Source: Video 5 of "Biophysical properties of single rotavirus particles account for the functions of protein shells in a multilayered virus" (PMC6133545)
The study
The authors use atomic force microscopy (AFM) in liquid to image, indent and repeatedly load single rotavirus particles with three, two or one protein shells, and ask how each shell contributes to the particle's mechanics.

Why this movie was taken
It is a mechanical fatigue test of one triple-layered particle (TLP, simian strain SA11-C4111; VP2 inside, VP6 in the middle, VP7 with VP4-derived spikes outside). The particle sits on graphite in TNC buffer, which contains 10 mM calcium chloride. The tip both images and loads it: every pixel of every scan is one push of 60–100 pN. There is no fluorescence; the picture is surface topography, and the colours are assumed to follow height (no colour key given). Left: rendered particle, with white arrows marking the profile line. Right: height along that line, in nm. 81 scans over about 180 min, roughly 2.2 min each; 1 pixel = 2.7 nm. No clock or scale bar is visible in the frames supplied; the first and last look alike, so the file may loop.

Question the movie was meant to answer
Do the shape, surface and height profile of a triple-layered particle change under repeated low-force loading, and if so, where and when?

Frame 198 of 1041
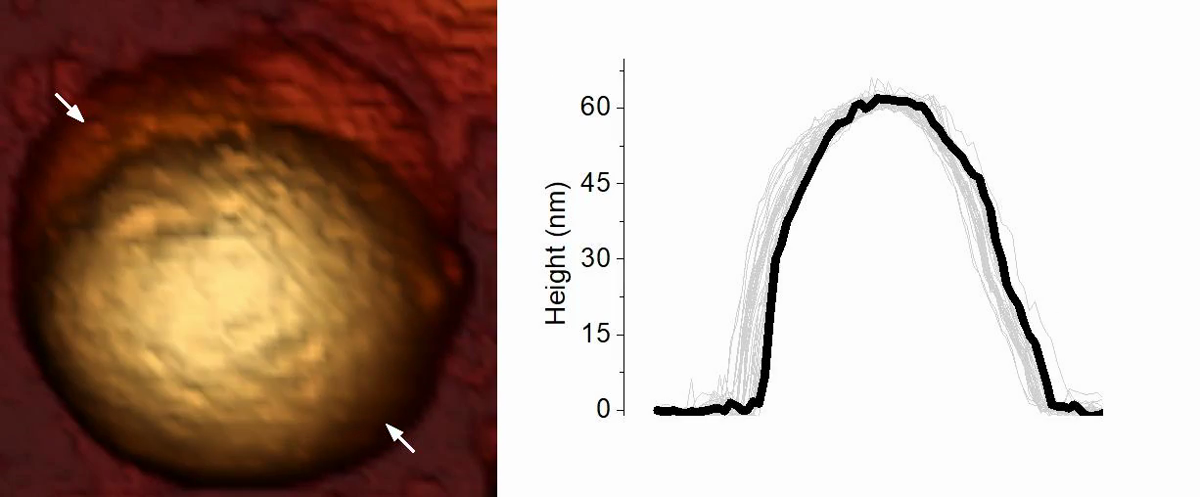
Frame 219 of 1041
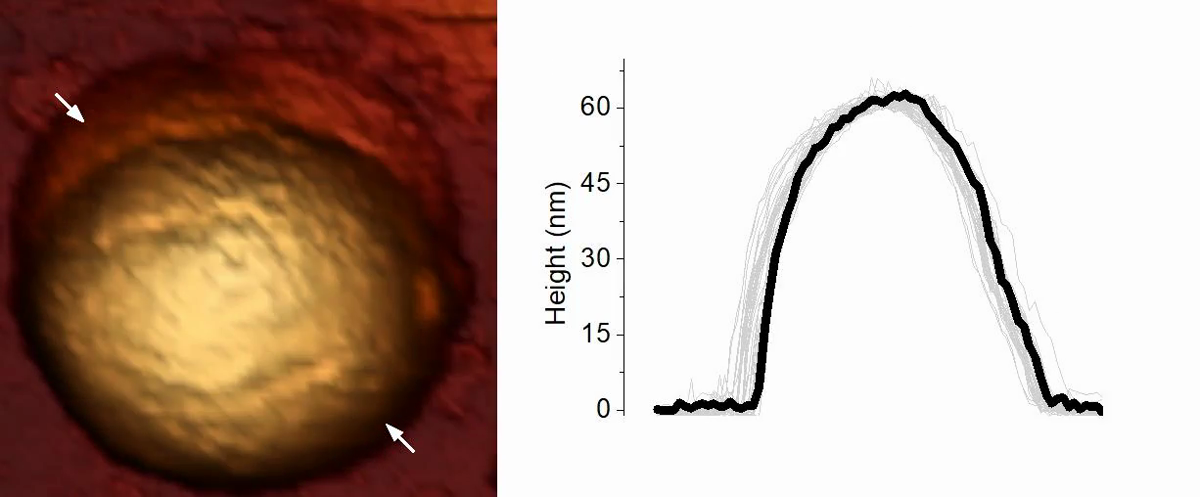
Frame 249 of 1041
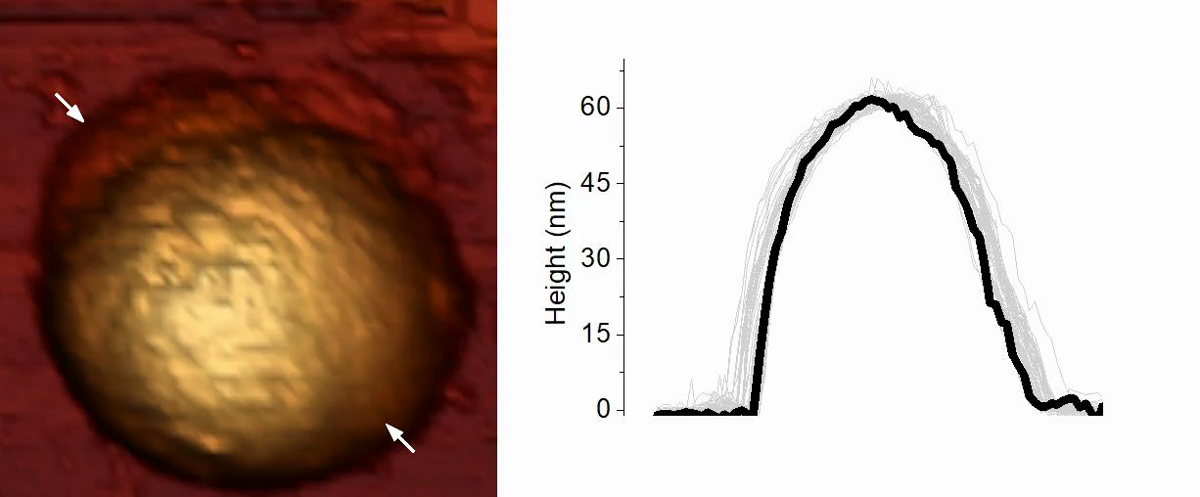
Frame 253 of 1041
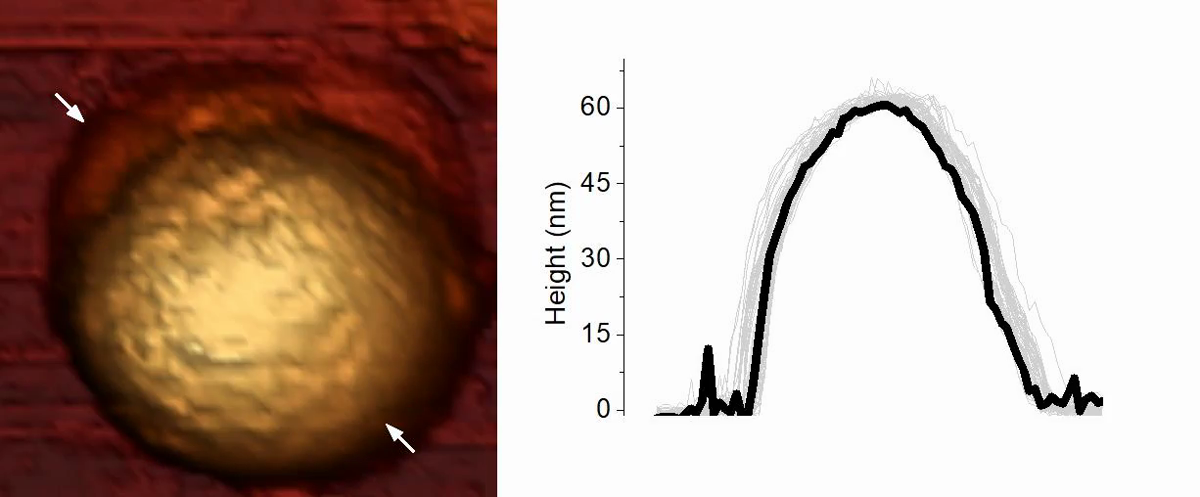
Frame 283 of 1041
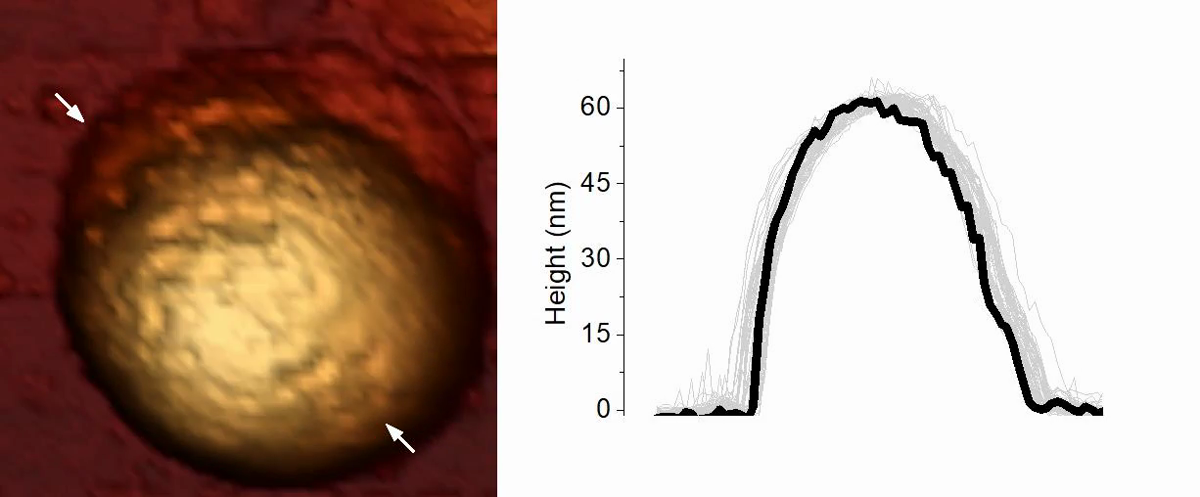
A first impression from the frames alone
A raised ledge with a dark edge forms about halfway through, survives a disturbance of the whole crown, and neither grows nor deepens. Frames show the ledge from about frame 159 in nearly every supplied scan. It breaks up at 248-258, returns by 268 in much the same form, and stays to the end while the particle outline shifts in the field. It is absent during roughly the first 70 min of loading. Inference: the outer coat may reach a stable, locally loosened state, such as VP7 trimers lifted at one edge or a trapped VP4 spike. That would be arrested damage, unlike fatigue that spreads. Part of the edge follows the scan direction, and a tip artefact would also travel with the particle, so the molecular cause is open.

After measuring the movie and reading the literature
Virus outer coat may chip under repeated tapping
The supposed raised ledge on this rotavirus particle reads as a sunken patch about 3 nanometres lower than before, which appears after about an hour of gentle tapping and widens; loss of a few outer-coat proteins would explain it, but a change in the probe has not been ruled out.

What is missing first: the tests that separate damaged virus from a changed probe (trace against retrace, a rotated scan, a fresh tip, raw heights) cannot be run on this file. The feature is seen; its cause is untested.

Rotavirus wears three protein shells. The paper's message is that the outer one, VP7, resists repeated gentle pushes while calcium is present. The first reader saw a raised ledge form on one such particle and stay unchanged. The feature is real, but its sign, onset, growth and place need correcting.

The file repeats one series three times, so only frames 1-347 count. A ledge template matches 49 of 50 scans from frame 129 on and 1 of 28 before. Onset is thus near scan 30, about 66 minutes, and coincides with a re-positioning of the particle.

Colour follows height: hue against the plotted profile gives r = 0.976, with an error near 1.5 nm on the crown. Read this way the ledge is a hollow, 2.3 nm deep at onset, 3.4-3.7 nm at most and about 3 nm at the end. It widens rightward until about frame 238, then holds. The plotted line runs from lower right to upper left, so the hollow lies on its end flank.

The printed profile gives only late support. Its sag on that flank is unchanged in frames 129-157 and rises from frame 203; the opposite flank also rises, though less. My control regions overlapped the area used for alignment, so their quietness is not independent.

VP7 is 3.5 nm thick, and a dark step beside a lower terrace is how shell loss looks in other movies. Loss of a few VP7 trimers therefore fits, at about even odds. Of the two other calcium-bathed intact particles, Video 1 develops a scarp by eye. Its broad 3.4 nm drop rests on two scans and grows outward beyond any VP7 thickness, which suits a narrowing tip as well. Video 6 shows no new scarp by eye before it is indented.

The chief rival is the tip. The particle's base narrows by about 6% later on, and both patches face the tip-broadened side. Against this, width was unchanged when the hollow appeared. Softening without protein loss also remains possible.

The paper says VP7 stays 'mostly intact' and tracks height near the apex; Fig 5 and its supplement show both scarps unmarked. Fatigue removing capsid pieces is known in adenovirus (abstract), and VP7 removal with EDTA is the source paper's own result. What is left as new is one measured patch on one particle: a modest case of a known kind.

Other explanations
1. Tip-shape change or tip-shoulder artefact (about 0.3). For: base narrows by about 6% later; fixed azimuth beside the skirt in both particles; edge partly along the scan axis; in Video 1 the profile deficit increases outward to 10-12 nm, far beyond VP7 thickness. Against: patch is already -2.2 to -2.8 nm while width is unchanged; bounded shelf and scarp; persists after the 241-253 disturbance; a double tip should add height (inference).
2. Local softening: pushed down under load without protein loss (about 0.13). For: cannot be separated in constant-force topography. Against: depth stays near 3 nm for about 110 min.
3. Raised VP7 edge or trapped VP4 spike, as the first reader proposed (about 0.03). Against: the bright band is lower by calibrated hue, and the late printed profile sags.
4. Registration or rendering error as sole cause (about 0.04). Against: scarp visible in single raw frames, late shelf in the printed profile. For: control ROIs are not independent of the alignment.

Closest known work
Nearest opened: PMC6133545 (source). Same movies; VP7-thick steps with EDTA; 'mostly intact' VP7 with calcium, wording that already allows small losses. Left as new: place, onset, depth and widening of one patch in calcium.
PMC13330545 (2026 review, opened at rotavirus/fatigue passages): cites the 2018 study, lists rotavirus as fatigue-susceptible; those passages have no VP7 patch.
Not opened, abstracts from search only: PMC3595926 (adenovirus fatigue, vertices lost then capsid cracks), PMC10081844 (adenovirus penton loss under fatigue), PMC6258952 (calcium removal strips rotavirus outer layer).

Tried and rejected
Luminance alone cannot give sign; calibrated hue used. Raised ledge: rejected by hue and the late profile. Onset at 159: rejected by template series. 'Breaks up at 248-258': contrast falls but the deficit remains. Later loops as repeats: rejected. Video 1's lower half and the Video 5 control ROIs as independent controls: withdrawn, because they overlap the alignment regions. Printed profile as proof of early onset: withdrawn.

